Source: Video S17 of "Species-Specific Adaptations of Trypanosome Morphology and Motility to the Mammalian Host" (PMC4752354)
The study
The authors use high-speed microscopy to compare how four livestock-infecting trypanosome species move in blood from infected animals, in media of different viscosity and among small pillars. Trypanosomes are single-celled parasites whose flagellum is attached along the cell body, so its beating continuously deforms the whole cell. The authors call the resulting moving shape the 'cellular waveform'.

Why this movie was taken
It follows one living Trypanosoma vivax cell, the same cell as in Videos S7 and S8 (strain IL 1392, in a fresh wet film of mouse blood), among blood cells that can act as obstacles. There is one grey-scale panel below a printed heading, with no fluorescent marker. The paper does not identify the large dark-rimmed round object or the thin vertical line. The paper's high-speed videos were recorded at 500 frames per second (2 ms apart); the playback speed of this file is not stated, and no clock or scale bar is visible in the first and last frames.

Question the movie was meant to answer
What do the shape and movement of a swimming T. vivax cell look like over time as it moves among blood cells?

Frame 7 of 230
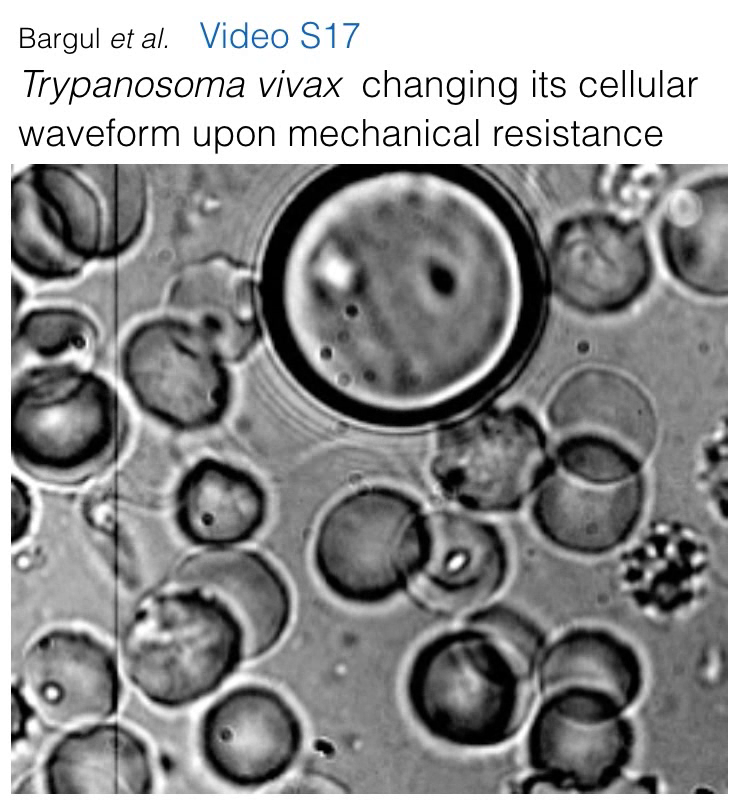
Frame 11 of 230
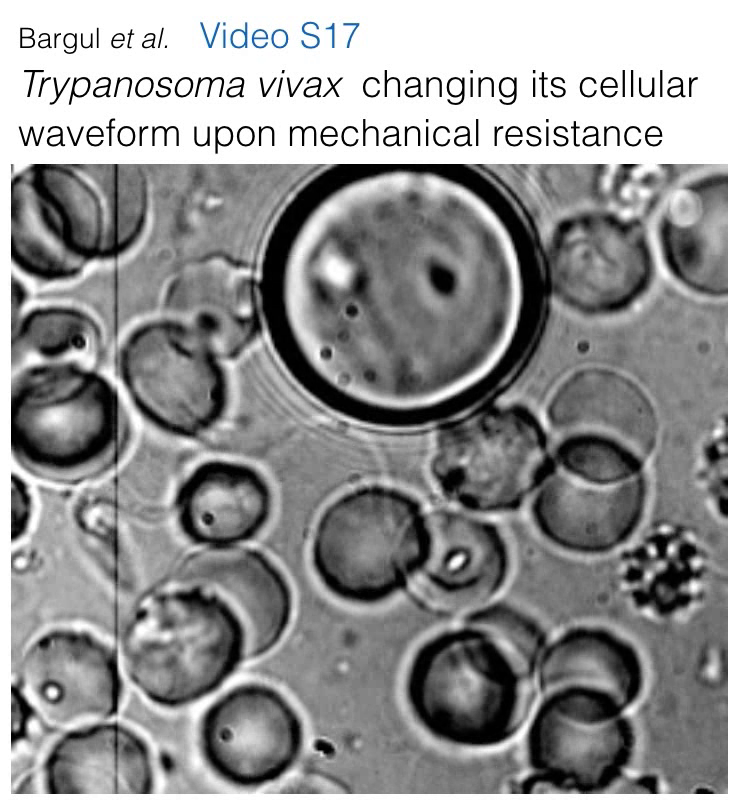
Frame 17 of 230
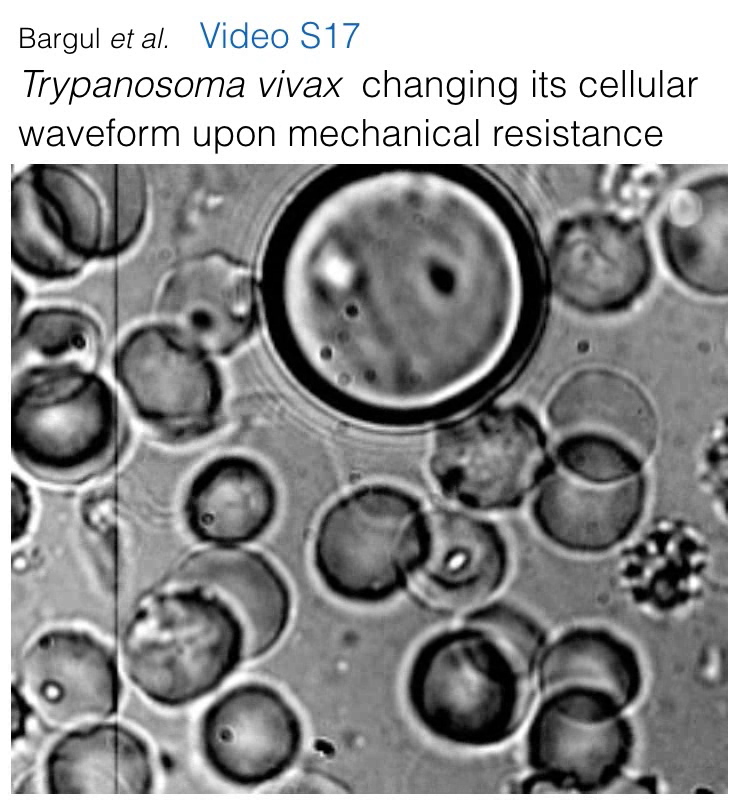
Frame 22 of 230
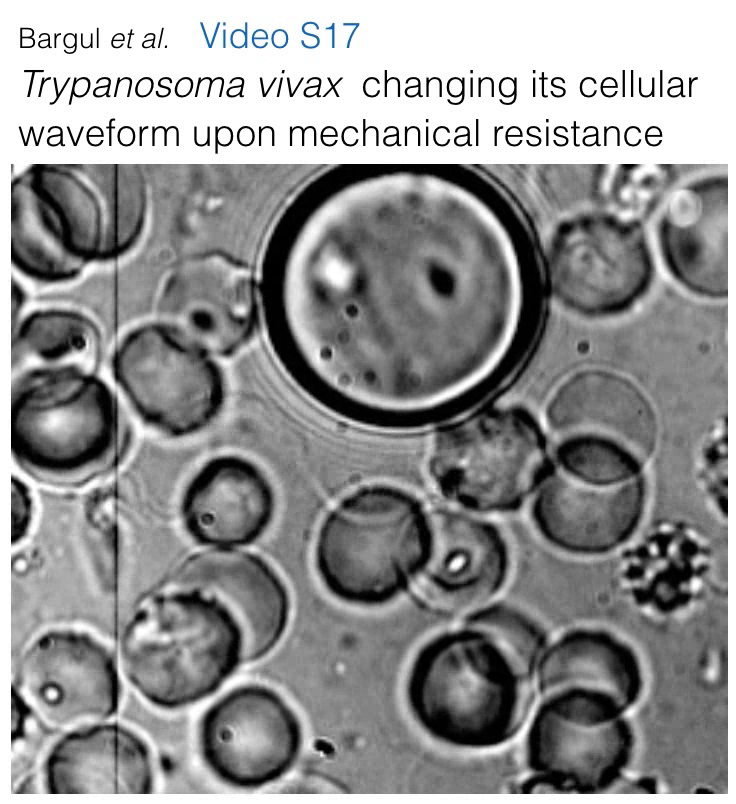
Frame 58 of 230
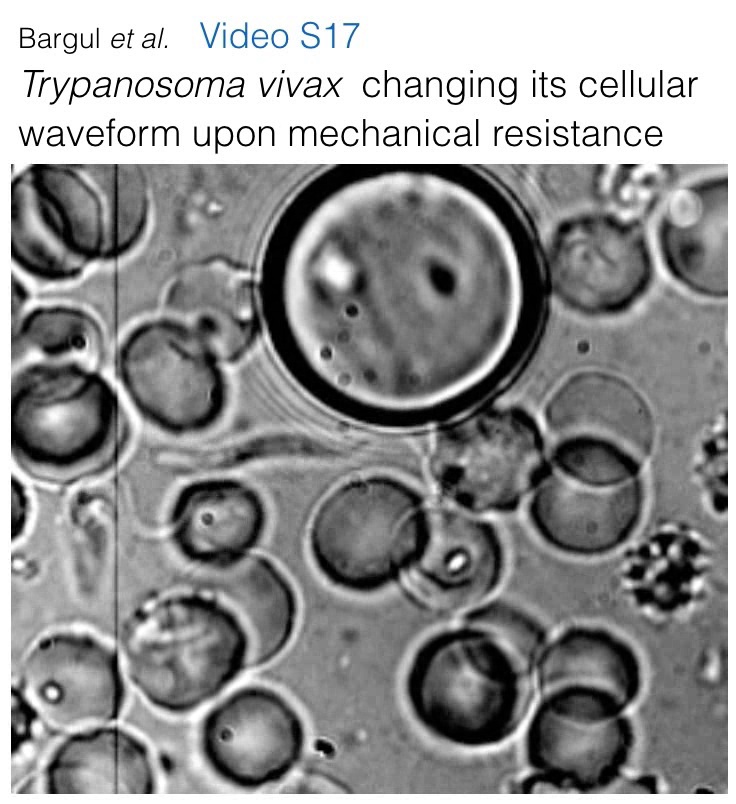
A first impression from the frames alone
Red cells are drawn into points facing the parasite, as if pulled and not only pressed. Seen: three different red cells briefly form a peak or teardrop on the side facing the parasite or its path, then round up. A thread leads to the point of the upper cell. Pressing alone would be expected to flatten or dent the facing side, as it does on the middle red cell. Inference: a flagellum that sticks briefly to the membrane, or is hooked under its margin, could tug it outward. Established: flagellar adhesion of T. vivax to red cells is reported. Sideways squeezing, suction by plasma flow or tilting of the cell could also make a point.

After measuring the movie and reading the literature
Swimming parasite presses red cells into brief corners
As a fast-swimming Trypanosoma vivax squeezed between red blood cells in one movie, three cells briefly became pointed: in two the point was mainly the corner left beside a pushed-in side, in the third the edge really bulged outward while the parasite lay across it, and pulling by sticking was not shown in any.

A red blood cell is a soft bag. A point on it can mean that something pulls the membrane out, or that one side is flattened and a corner is left beside the flat. Whether the parasite sticks to the cell cannot be tested here: there is one focal plane and no adhesion-free control. The outlines can still show which way each edge moved.

The movie holds 155 distinct images; small stage wobble was removed. All three named cells do become pointed. In two of the three, the side by the parasite moves in.

In the overlapped cell (frames 190-196) that side moves in by 16 px against the undisturbed outline, or 9 px after centring the cell, and the corner lies between 2.8 px inside and 0.3 px outside the resting place. Not everything fits a simple dent: relative to the cell's own centre the corner stands out 1.7-3.5 px, and after the press, at frames 199-206, it lies 4-6 px outside rest. The cell also moves toward the pocket at other times, with some movement of its neighbour, so this may be rebound or flow, but a late tug is not excluded.

In the small cell (frames 4-9) the dent grows from 2.0 to 6.7 px while the corner's protrusion stays near 2-3 px, with three different baselines, and the cell moves away.

The third, upper cell differs. Its edge moves outward, by 13 px at frame 17, and is back inside by frame 24. Dark parasite bands cross the edge, so part of that may be parasite. A line inside the cell sweeps down to the rim as the rim goes out, and returns as it recovers. I infer that the body, lying across the margin, pushes the edge from within the outline. Weak further swings about 30 ms apart fit the 29 Hz beat for three peaks but not clearly after that.

Other movies add little: facets recur in S8, which is the same parasite; S9 shows a flagellum leaving a margin with no point; S11 and S7 are not decisive.

All eight main figures were viewed; none plots red-cell shape. The nearest paper opened shows T. vivax adhesion and deformed red cells in fixed sheep blood. Another reports red cells displaced but not deformed. What remains is small: live, reversible denting of two red cells and an outward bulge of a third, beside one parasite. Pulling is not supported in two of three and unproven in the third.

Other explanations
(a) Adhesive or hooked tug. For: the upper cell bulges outward (1 of 3); thread-like lines meet its point; the overlapped corner stays 4-6 px outside rest at frames 199-206 while the flagellum lies below it; adhesion of T. vivax to sheep red cells is reported (PMC4884851). Against: no strand at release in any of the 3; near side moves in for 2 of 3; in the upper cell the line is inside the rim, not beyond it. About 0.12.
(b) Flow or push passed on by neighbours. For: the overlapped cell moves toward the pocket in episodes at frames 139, 161, 180 and again after frame 199, with the crenated neighbour also shifting; this can explain the late outward position. Against as cause of the points: these episodes are mainly translation and the flank indentation follows the parasite arch. Contributes; about 0.06 as sole cause.
(c) Tilt, or parasite outline merging with the rim. May inflate the upper cell's 13 px; cannot explain the two indented flanks. About 0.05 as sole cause.
(d) Drift, focus, duplicated frames: rejected.

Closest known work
Nearest: PMC4884851 (opened, passages): fixed sheep blood, T. vivax adhering to red cells, most often by the free flagellum, deformed red cells, motility-caused 'pinching out' cited. Same: T. vivax altering red cells. Differs: no dynamics.
PMC3499580 (opened, passages): live trypanosomes in mouse blood; red cells displaced, not deformed. Left as new: live, reversible dents and one outward bulge in three red cells beside one T. vivax.
PMC6759355 (opened, passages): T. carassii anchored to red cells by the posterior end; no pulled points in passages read.
PMC12136433 and PMC10032539: search results only, not opened. Other searches showed no live account of red cells drawn to points by a trypanosome.

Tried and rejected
Temporal-median subtraction to isolate the flagellum: red-cell motion dominates. First outline baselines mixed translation and deformation; redone with centred outlines and several baselines. For the small cell, baseline frames 155-200 is noisy (cell-frame sd 2.58 px) and frames 16-22 holds only 5 images; frames 120-150 (26 images, sd 0.76 px) was added. Beat periodicity of the upper edge: suggestive over three peaks only, not confirmed beyond. T. brucei S11 as non-adherent control: rejected (overlap; adhesion cited for T. brucei in PMC4884851). No scale bar in S17, so pixels are kept (red cell about 116 px across, from traced area).

